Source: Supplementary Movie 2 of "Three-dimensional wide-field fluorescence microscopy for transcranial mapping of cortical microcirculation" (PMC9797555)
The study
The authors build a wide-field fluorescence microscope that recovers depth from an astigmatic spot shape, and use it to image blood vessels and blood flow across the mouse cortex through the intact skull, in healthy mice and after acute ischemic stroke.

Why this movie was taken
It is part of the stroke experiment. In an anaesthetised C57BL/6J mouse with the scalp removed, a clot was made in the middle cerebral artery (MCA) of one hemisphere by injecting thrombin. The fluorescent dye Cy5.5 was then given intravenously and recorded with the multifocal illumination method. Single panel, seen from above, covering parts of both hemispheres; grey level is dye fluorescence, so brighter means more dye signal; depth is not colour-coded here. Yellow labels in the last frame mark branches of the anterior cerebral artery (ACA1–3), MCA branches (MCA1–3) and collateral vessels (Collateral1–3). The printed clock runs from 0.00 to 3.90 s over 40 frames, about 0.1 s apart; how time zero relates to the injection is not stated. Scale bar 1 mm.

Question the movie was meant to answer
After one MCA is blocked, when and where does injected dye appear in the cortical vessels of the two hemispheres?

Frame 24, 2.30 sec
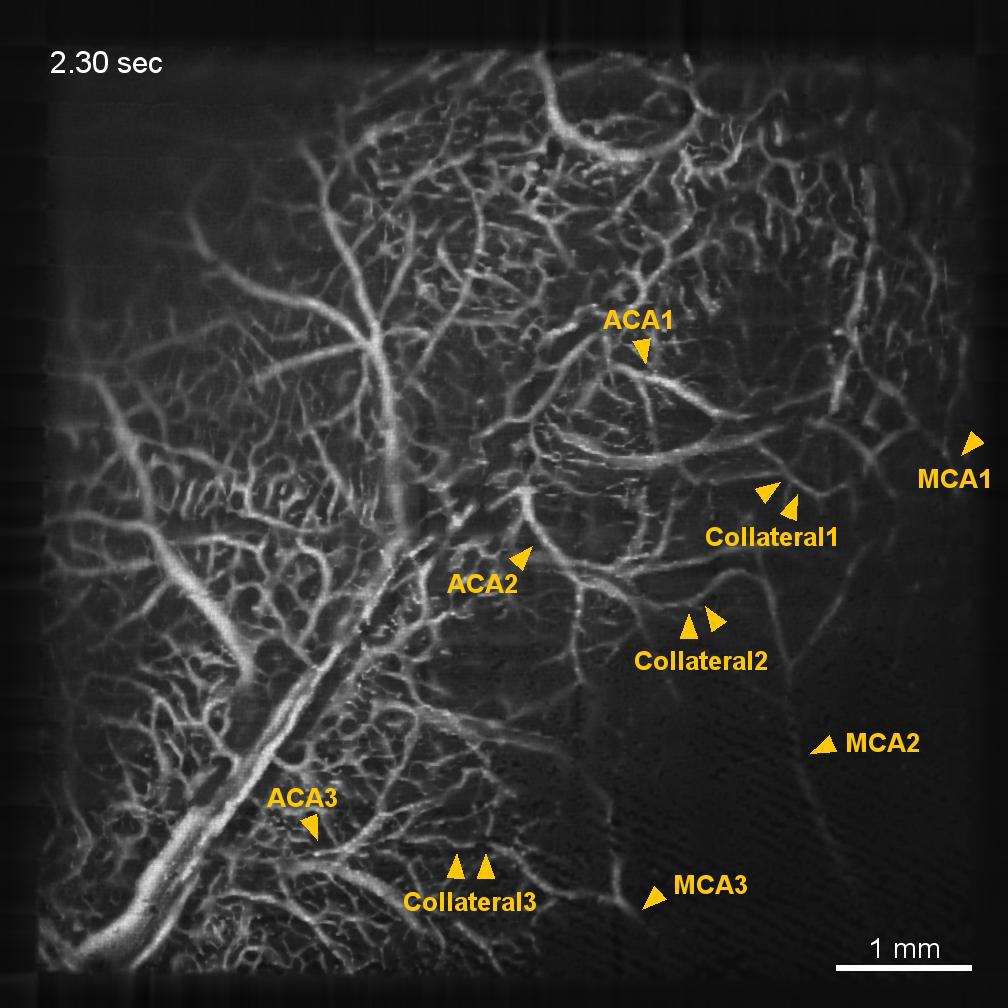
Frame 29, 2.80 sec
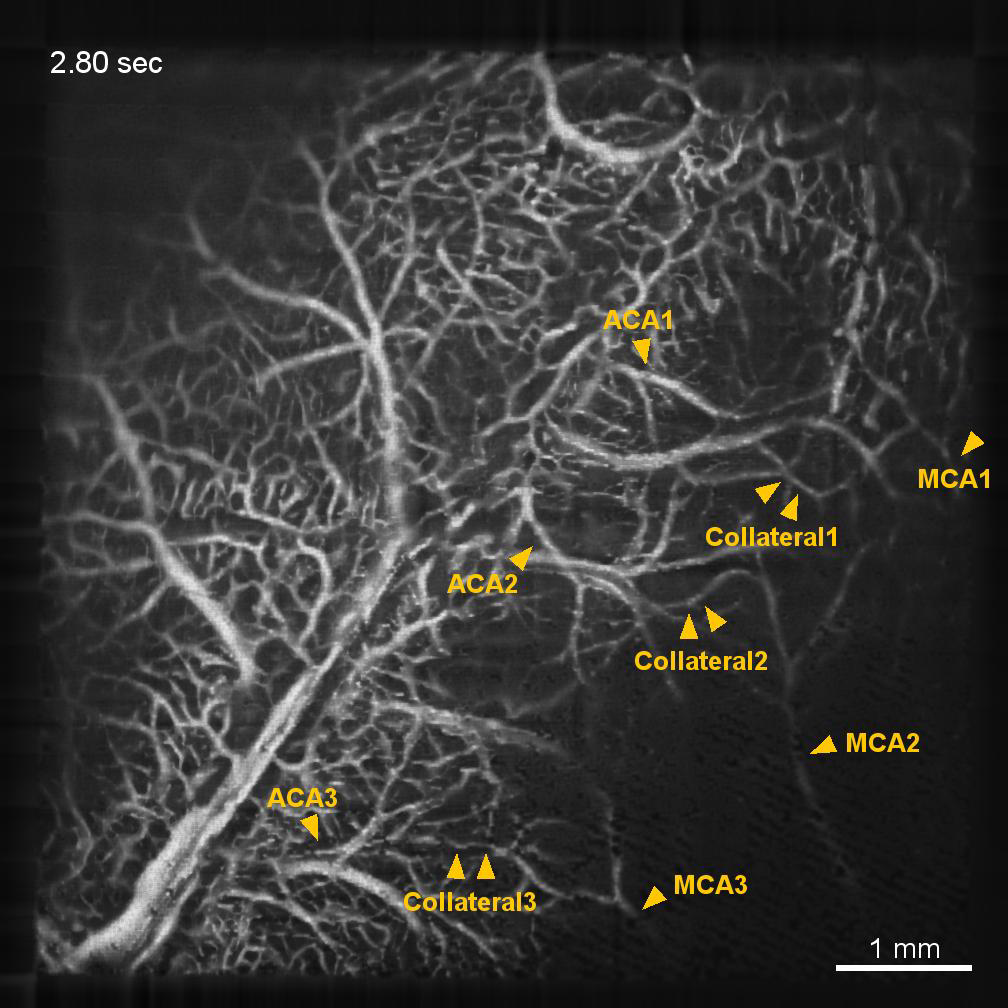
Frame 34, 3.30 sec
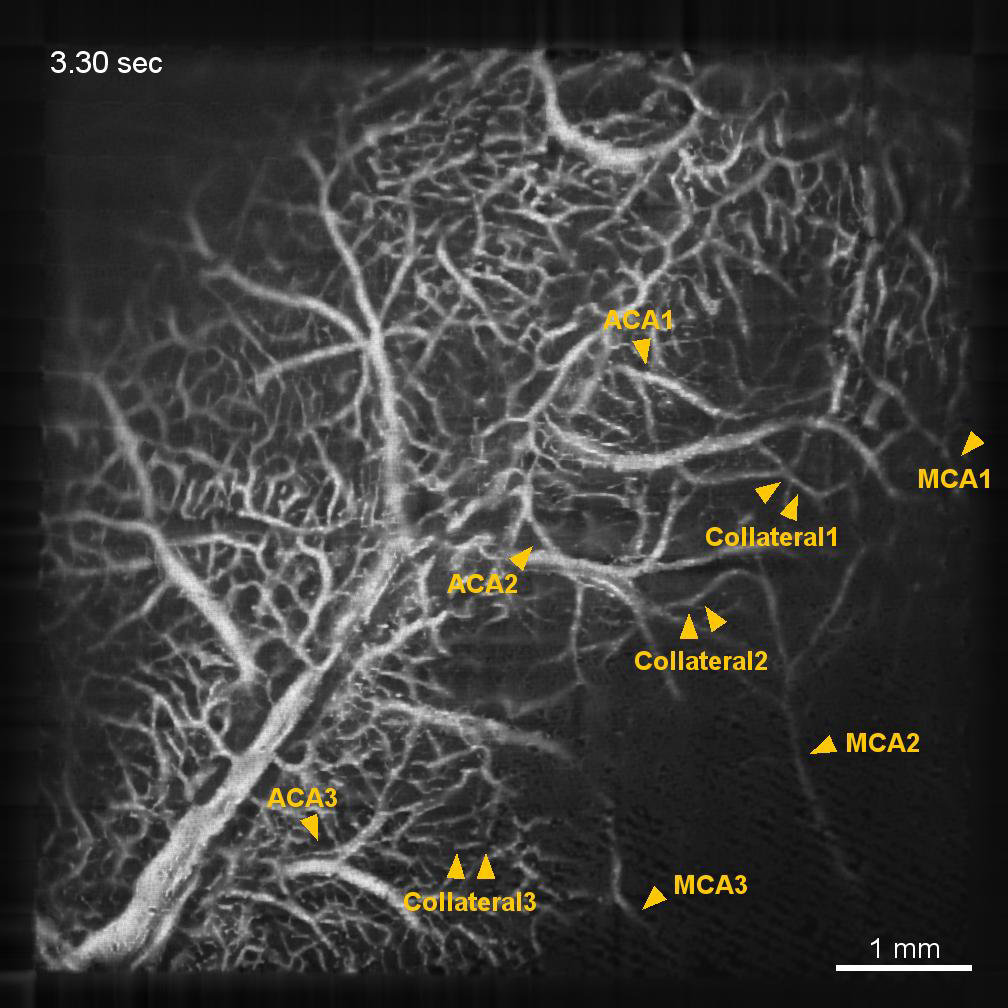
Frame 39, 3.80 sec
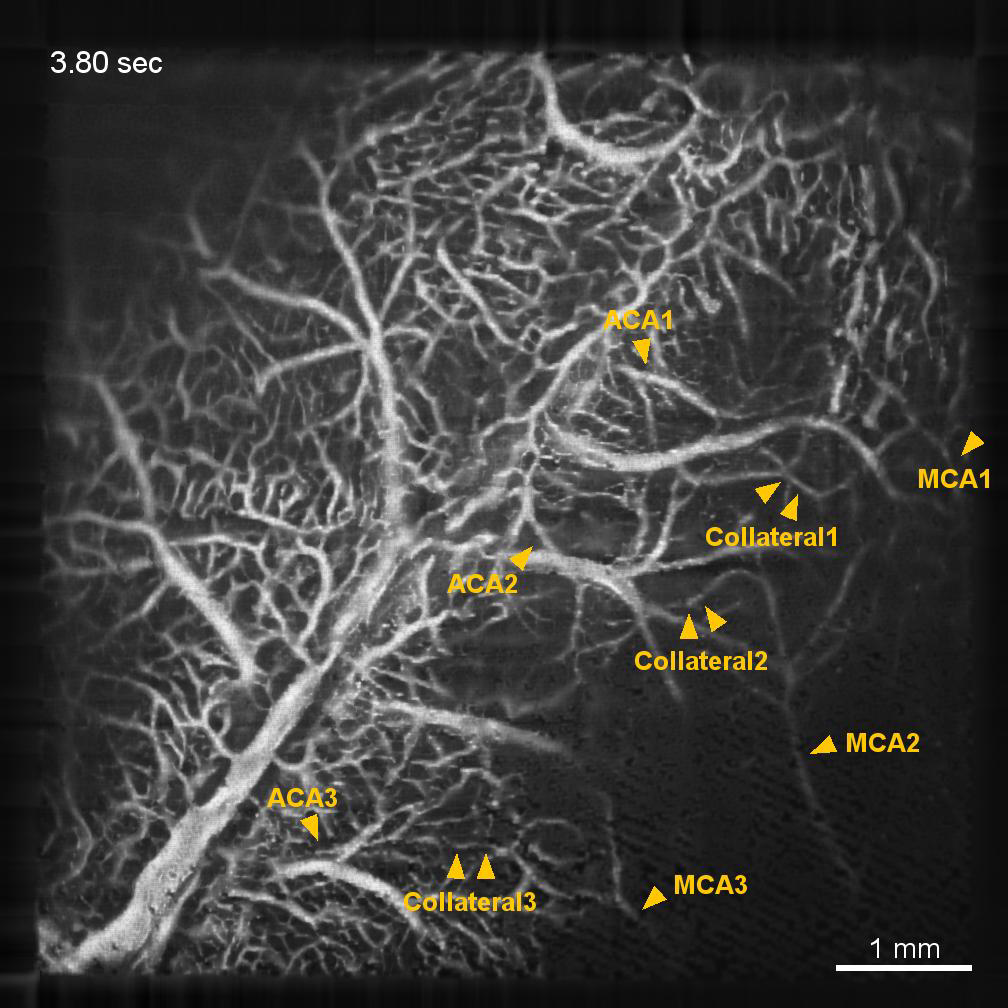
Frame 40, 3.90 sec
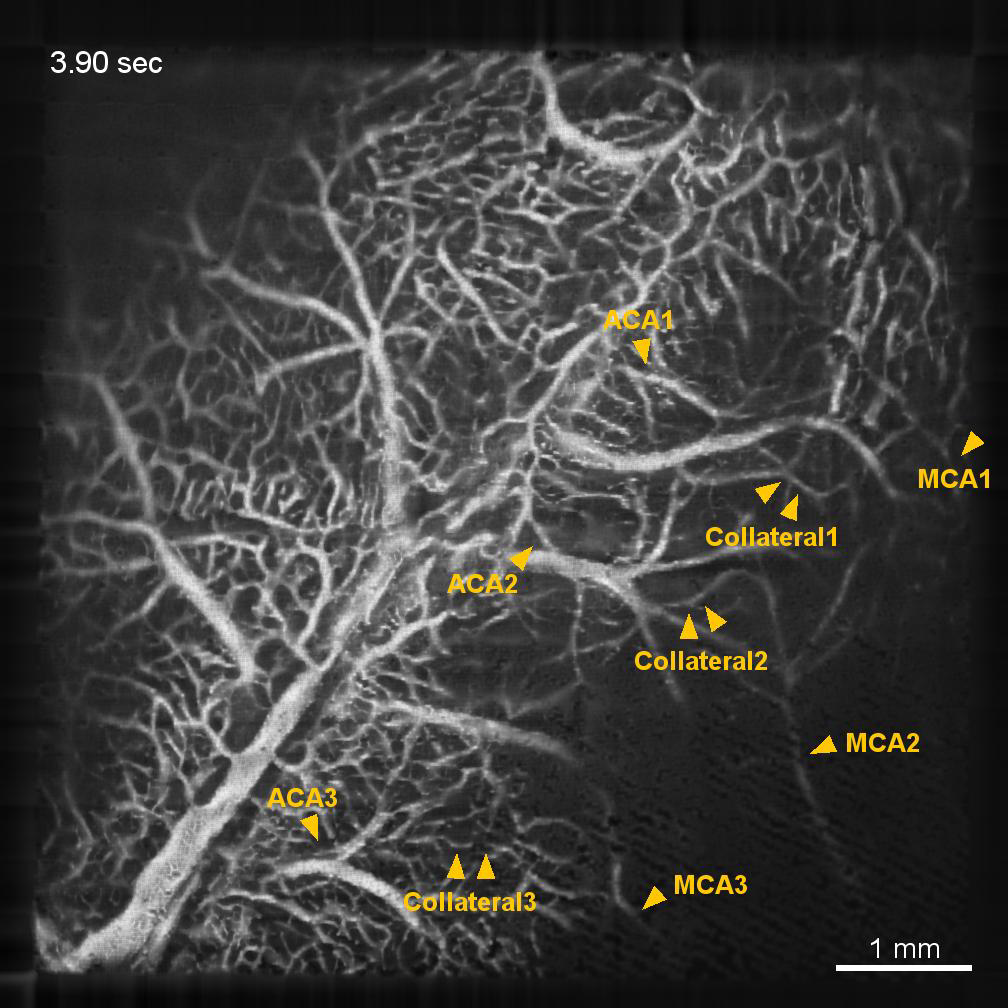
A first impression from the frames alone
The probable vein at the rim of the core seems to fill outward, away from its expected drainage end. Seen: from about 2.8 s this vessel strengthens beside the already filled vein and becomes traceable toward the MCA2 fork by about 3.8 s, with no network visible at its outer end. Established: a draining vein should receive dye first at its tissue end and pass it toward the midline. Inference: the apparent medial-to-lateral advance may be venous reflux into a low-pressure core, or normal drainage in which the medial part is detected first because more tributaries join it. The notes read it as drainage from rim tissue. Reflux would reverse that reading, because dye there would not show that rim tissue had been perfused.

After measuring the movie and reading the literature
Vein beside stroke core probably drains normally
After a mouse stroke, a faint late-filling vein seemed to fill outward into the damaged area, but its outer end brightens no later than its middle and a late dark stream runs from it along the centre of the larger vein it joins, so it probably drains normally, only late and dimly, although flow direction could not be seen directly.

Flow direction in this vessel could not be tested directly: there are no particles to follow, and this is one vessel, one bolus, one mouse. What follows is inference from timing.

After the middle cerebral artery was blocked, dye reached the edge of its territory through collateral arteries, and a broad faint vessel beside Collateral2 appeared late. The first reader saw it become visible outward from its midline end and asked whether venous blood was flowing backward into the core.

The vessel and the outward spread of visibility are there. Most of the spread is brightness: late contrast falls from 50 to 14 grey levels outward, and dimming the medial curve with no delay predicts thresholds of 2.3-2.8 s. Measured values are 0.2-0.4 s later in 5 of 5 segments, so a residue remains. The middle does lag the medial end: later in 51 of 72 analysis settings, never earlier. That counts against my reading. But the outer limb is earlier than the middle in 50 of 72 settings and later in 16, so there is no single outward wave. The same measure does find true sequential filling in the collateral-fed artery (0.93, 1.17, 2.36 s). The vessel does not end at the MCA2 fork but passes over it into a limb with fine twigs near it.

The main clue to direction is the trunk it joins. In 3 of 3 cross-sections scored, the central lane half-rises at about 2.7 s and the outer lanes at 2.0-2.4 s. The late filament leads into this vessel more than into its southern neighbour. I infer that undyed blood was still leaving this vein toward the midline between brighter streams; early-dyed trunk blood pushed outward should have brightened it sooner.

The lag has no proven cause. An earlier-filling twig appears to join there, but the junction is not shown. I first took a neighbouring vein as proof that medial-first order is common; over four comparison veins it holds in one, with one flat, one lateral-first and one mixed. I have lowered normal drainage to about 75%.

The source paper draws this vessel, late and shallow, in its time-to-peak and depth maps, and its 4.0 s panel marks an artery branch instead. Supplementary Fig. 4 is static. The passages I read do not discuss venous direction. Late cortical vein filling in stroke is known in patients (PMC5137111); only this single example with its lane clue is added. Reflux is not supported, but diversion from the neighbour is not excluded.

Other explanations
REFLUX OF EARLY-DYED TRUNK BLOOD INTO THE CORE, about 0.06. For: V3 later than V1 in 51 of 72 settings; 5 of 5 segments later than pure scaling. Against: outer trunk lanes reach half by 2.0-2.4 s while this vessel and the central lane do so at about 2.7 s, and the outer limb is later than the middle in only 16 of 72.

DIVERSION OF LATE BLOOD FROM THE SOUTHERN NEIGHBOUR S INTO THE MEDIAL PART, about 0.08. For: S1 and V1 half-rise together (2.70, 2.66 s), and it would give the medial-to-middle lag with an earlier outer limb. Against: the late filament is more continuous with this vessel than with S, and it needs a sharp turn.

UNRELATED OVERLAPPING VESSEL OR ARTERIAL SPILL-OVER, about 0.06. For: the collateral artery lies beside V1, and an MCA2 side branch lies below with half-rise about 2.65 s. Against: depth colour continuous with the trunk; much later than the artery beside it.

LAG PRODUCED BY LABELS, COMPRESSION OR NORMALISATION, about 0.05. For: 21 of 72 settings show no V1-V3 lag; labels flank V3. Against: never reversed in 72. The vessel itself is real, as it appears unlabelled in Fig. 4a, b and h.

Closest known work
Nearest opened: PMC5137111 (matching passages): delayed late cortical vein filling in human stroke on dynamic CT angiography, tied to proximal occlusion and poor collaterals. Same: veins of the affected territory fill late. Different: human CT, no dye order within one vein. What is left as new here is only a single-vessel example with a trunk-lane clue to direction, in one mouse.
PMC9797555 (source, opened): plots the vessel and its lateness; direction not discussed in the passages read.
PMC11996772 (opened, matching passages): review of cortical venous drainage as a readout of tissue perfusion. No single-vein dye front in the passages returned.
PMC12028601 (opened, matching passages): theory of venous steal and its reversal; no pial vein imaging in the passages returned.
PMC2890583 (opened, matching passages): reversed flow into MCA branches via collaterals in rat; arteries, not veins.
PMC5517621 (search abstract only): parallel laminar streams at a microfluidic confluence.
Ten title/abstract searches found no report of venous reflux into ischaemic mouse cortex; this is a limited search.

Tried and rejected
Lag-versus-scale fits against V1: best lags ran from -1.0 to +0.9 s, changing sign between segments and signals. For V2 and V3 they gave +0.7 to +0.9 s against V1, which goes with an outward lag; for V4-V7 mostly negative. Not stable enough to use.
Per-pixel half-rise map: no clean outward gradient, but contaminated by glow and labels.
First kymograph with averaged flanks: contaminated by the collateral artery.
Comparison veins: N medial-first; S flat; Cl lateral-first in 48 of 66 settings, possibly mixed with arteries; P mixed (P1 to P4 28 later, 8 equal, 12 earlier of 48; P2 to P4 48 of 72 earlier). The other contralateral vein (Cn) was 2.15, 2.25, 1.75 s, with the outer contrast too weak or mixed. My earlier use of N alone as proof of a general pattern is withdrawn.
Bootstrap failed for V2 and V4 (label gaps); the V7 upper bound reaches 3.38 s.
The longer recording (Fig. 4f, about 11 s) is not available as a movie.

